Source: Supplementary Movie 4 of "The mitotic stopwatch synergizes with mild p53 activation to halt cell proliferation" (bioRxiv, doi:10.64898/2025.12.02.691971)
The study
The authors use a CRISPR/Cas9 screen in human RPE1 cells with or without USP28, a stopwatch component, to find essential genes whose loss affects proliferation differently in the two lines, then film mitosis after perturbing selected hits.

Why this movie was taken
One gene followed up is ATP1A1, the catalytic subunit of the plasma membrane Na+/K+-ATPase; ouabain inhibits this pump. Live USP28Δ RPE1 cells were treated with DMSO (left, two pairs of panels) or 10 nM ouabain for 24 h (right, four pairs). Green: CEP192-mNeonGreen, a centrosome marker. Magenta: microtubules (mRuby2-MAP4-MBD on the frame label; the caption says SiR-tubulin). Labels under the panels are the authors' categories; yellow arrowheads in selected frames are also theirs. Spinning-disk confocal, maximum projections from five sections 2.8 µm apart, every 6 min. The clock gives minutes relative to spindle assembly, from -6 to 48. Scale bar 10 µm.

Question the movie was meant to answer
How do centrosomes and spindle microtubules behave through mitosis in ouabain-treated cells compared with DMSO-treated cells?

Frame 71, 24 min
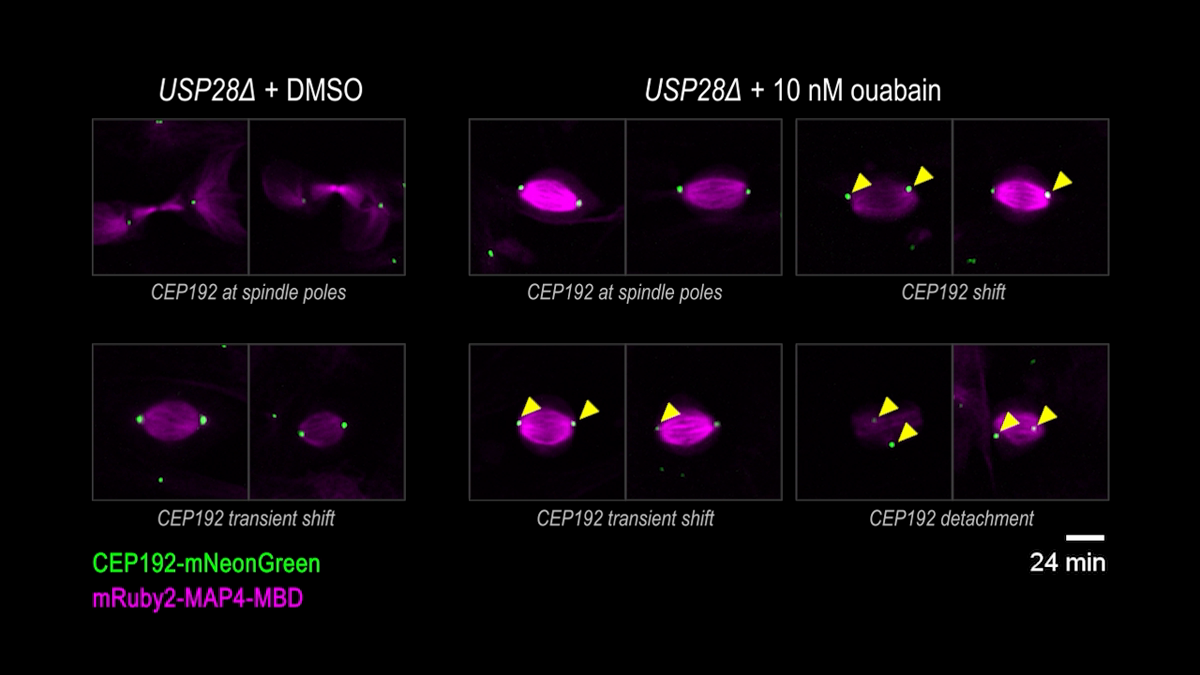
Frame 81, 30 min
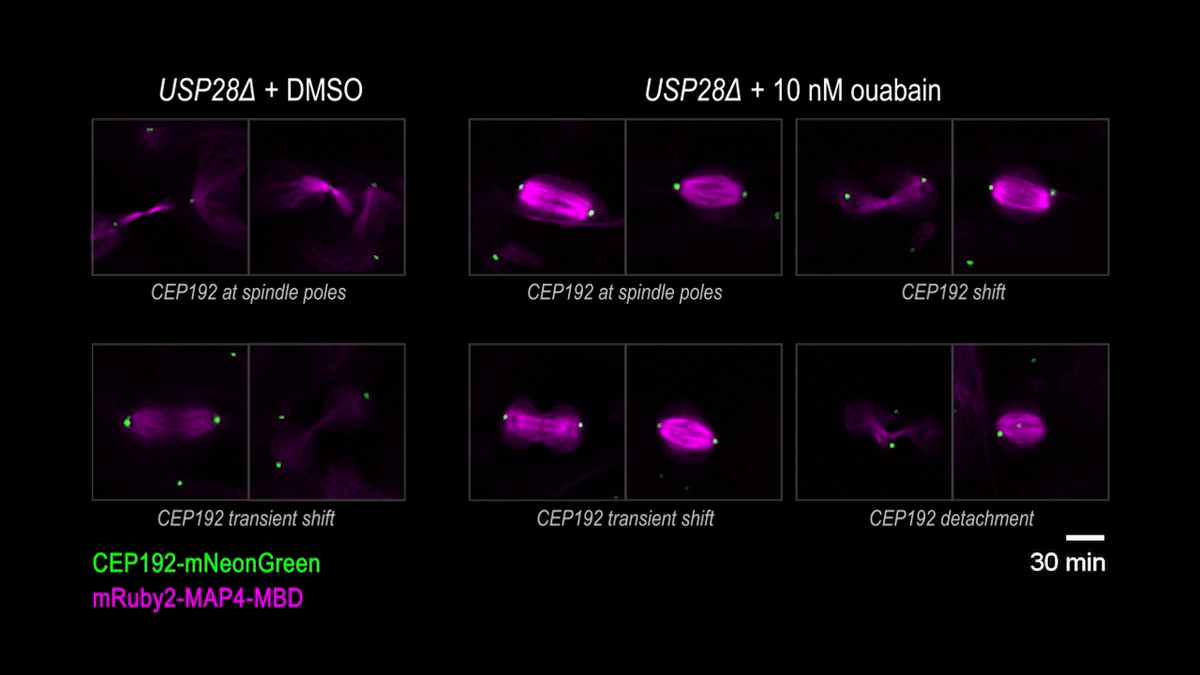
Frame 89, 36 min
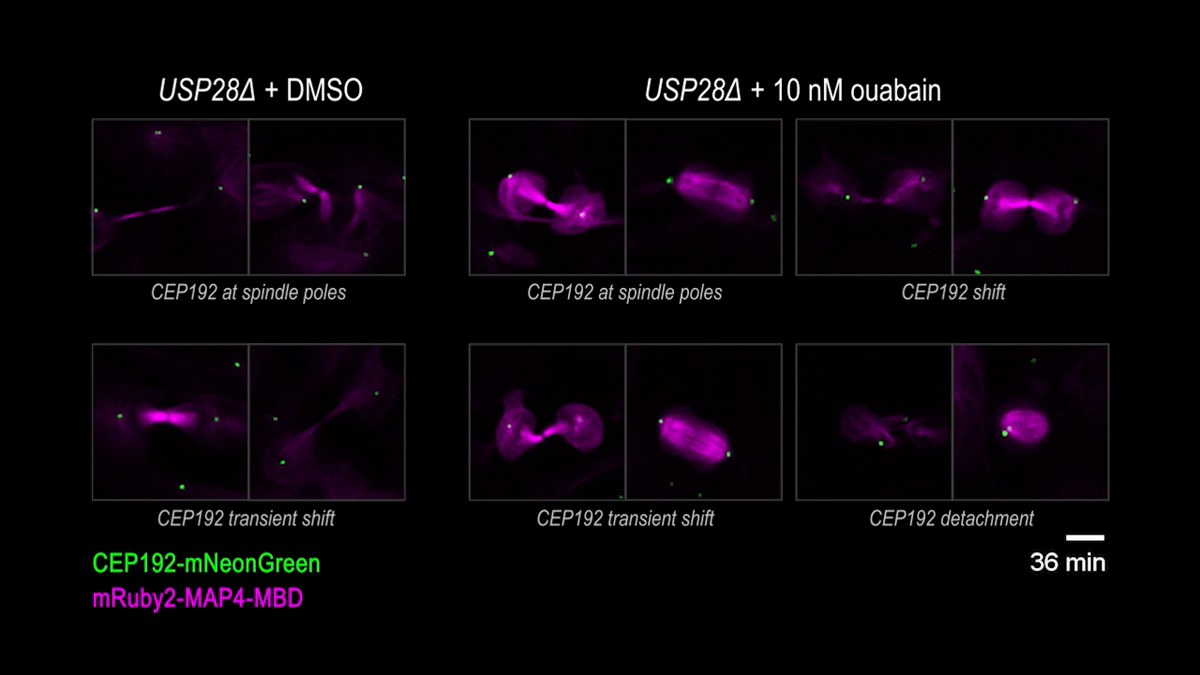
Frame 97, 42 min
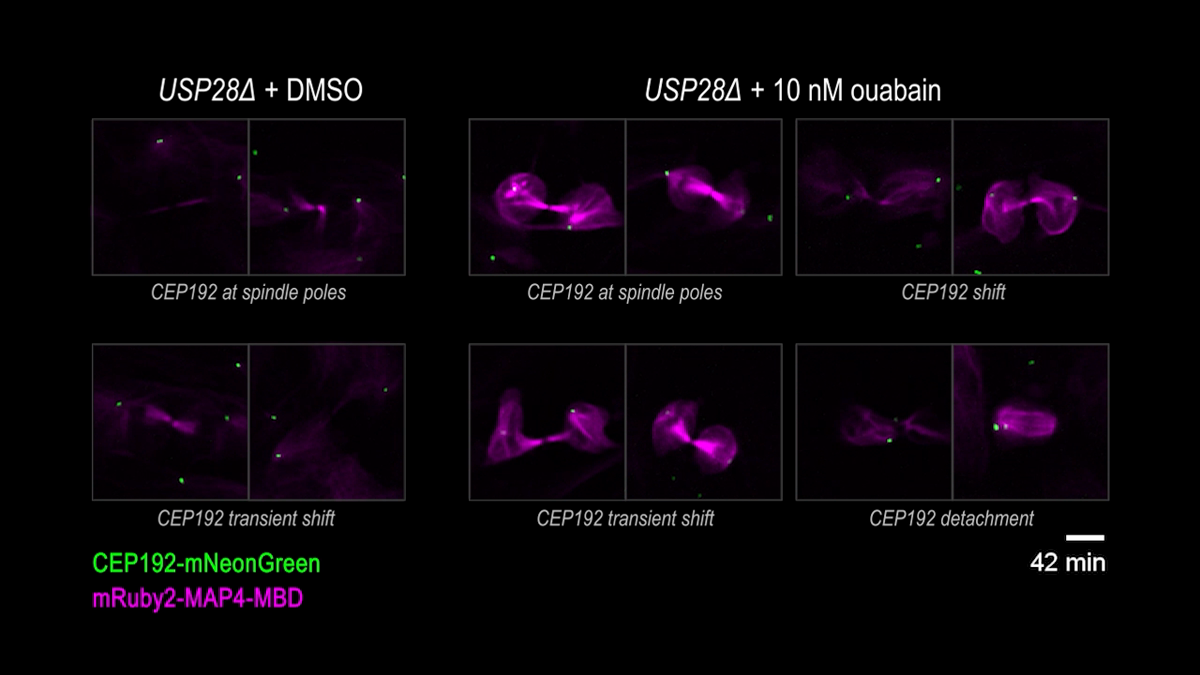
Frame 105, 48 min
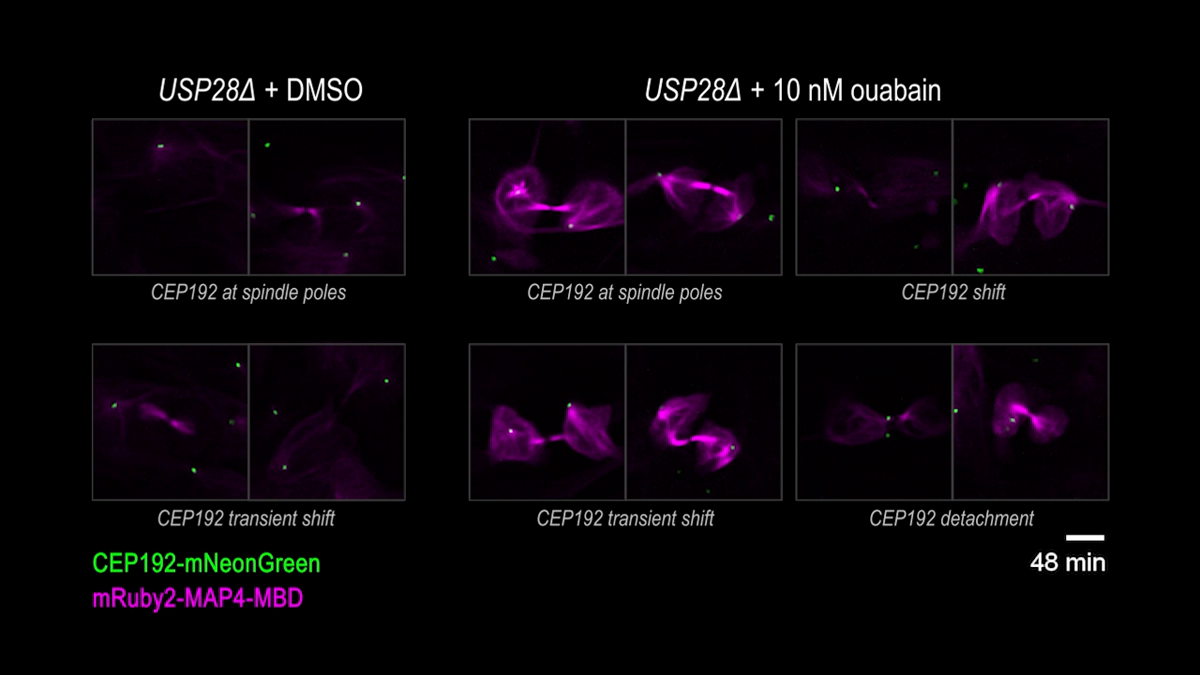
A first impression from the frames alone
Both centrosomes gather at one spindle end and lie in one half after furrowing. Seen: from 36 min two CEP192 foci about 2 to 2.5 µm apart sit at one end of the barrel. The barrel elongates at 42 min with no focus at its other end. At 48 min the pair is in one lobe, one focus dim. Established: acentrosomal poles can segregate chromosomes, and centrosome loss in later cycles can prolong mitosis. Inference: a metaphase tethering fault could make one daughter with no centrosome and one with two. In USP28-positive cells the stopwatch might read this only a generation later, which would separate the cause from the arrest.

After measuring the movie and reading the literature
Both centrosomes end up in one dividing half
In one human cell treated with a sodium-potassium pump blocker, one centrosome left its spindle pole, moved to the other pole, and as the cell began to cleave both centrosomes lay in the same half; whether one daughter finally keeps both was not filmed.

What cannot be tested comes first. Neither abscission nor centriole number nor the next mitosis is filmed, and the cells lack USP28, so no claim about inheritance or the stopwatch is shown here.

Each daughter normally receives one centrosome because each centrosome stays with its own pole. In one of eight ouabain cells in this movie that fails in a striking way. The cell has a focus at each end of its spindle. From 18 to 36 min the right focus moves along the spindle (0.91, 0.81, 0.44, then 0.19 of its length), while the left focus stays put. The foci close from 12.5 to 1.9 µm, yet the spindle stays about 12 to 13 µm long: the pole remains while its centrosome leaves. The barrel elongates at 42 min with both foci at the left, and at 48 min both lie in the left lobe, one dim. The right lobe shows no focus; copies of the dim focus placed there are found every time down to a quarter of its brightness. The reader's observation is confirmed, with the crossing added.

In Supplementary Movie 3, one of six perturbed cells clearly ends with both foci on one side of the bridge, and one more probably does; none of seven DMSO cells across the two movies does so while both foci are in view. That makes two clear and one probable of 14 picked cells, which is not a frequency.

Some results count against a firm reading. One focus dims sharply at the last time point. In another cell a focus disappears for one time point and returns, and one splits. Foci lying near bridges could still change sides. I therefore give 88% to the placement and 65% to a final 2:0 split. Nor can such a split explain the delay in the mitosis in which it occurs: full detachment is found in about 11% of ouabain cells, while mean timing rises from about 21 to 32 min.

The paper reports and counts detachment. It prints this cell to 42 min in Extended Data Fig. 2a and the matching knockout cell in Fig. 3d, without comment on both centrosomes being on one side. The outcome is known in fly asp mutants, where one daughter can inherit both, and abnormal segregation is seen after CEP215-HSET disruption. What remains new is the cause, sodium pump inhibition, in human cells. Counting centrioles after abscission in cells already classed as detached would settle it.

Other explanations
1. One centrosome split in two and the other out of focus in the right half. For: unequal pair at 48 min; in Movie 3 ouabain cell 2 one focus is missing at 32 min and back at 40, and another splits at 56 min. Against: two foci track from opposite poles and are both bright at 36 and 42 min, so a loss and a split must fall in the last 6 min. About 9%.
2. Spindle tilt mimics the crossing. Against: spindle length is constant while focus separation falls from 12.5 to 1.9 µm. About 3%. Passing through or over the spindle cannot be told apart.
3. A neighbour's centrosome. Against: it is seen separately at the panel edge. About 1%.
4. One centrosome returns to the other half before abscission. Cannot be tested; about 20 to 25%.
5. The mitotic delay has other causes. Supported: only about 11% of ouabain cells detach fully but mean timing rises from about 21 to 32 min, so a 2:0 split is not the main cause of delay in this mitosis.

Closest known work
Nearest: PMC10047693 (opened), a review citing Schoborg 2015 (original not opened): in live fly asp-mutant neuroblasts detached centrosomes move randomly and in some cases one daughter inherits both. Same outcome; differs in organism and cause.
PMC4802056 (opened): CEP215-HSET loss detaches centrosomes in vertebrate cells; a movie is captioned 'complete detachment of centrosomes and abnormal centrosome segregation'.
PMC4946878 (opened): centrosome loss in RPE1 gives about 100 min mitoses and 53BP1-USP28-dependent arrest; supplies the proposed later step.
PMC5862615 (abstract opening only): bufalin or pump knockdown blocks Aurora A/B activation; no inheritance result seen.
Left as new: the same outcome after sodium pump inhibition in human cells, as single examples.

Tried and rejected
Repeated frames: present and allowed for. Spindle tilt and neighbour's centrosome: rejected. Hidden third focus: none, with a positive control by injected foci. Drop-out test in Movie 3: one perturbed cell loses a focus inside the panel for one time point and regains it, which counts against reading single frames; the apparent gap of knockout cell 2 at 40 min is a focus at the panel edge, visible in Fig. 3d. My first count of two clear repeats in Movie 3 was narrowed to one clear and one probable. Brightness was not interpreted as protein amount since display values saturate. A 24 px scale-bar reading in a check was cut by the crop; it is 40 px.

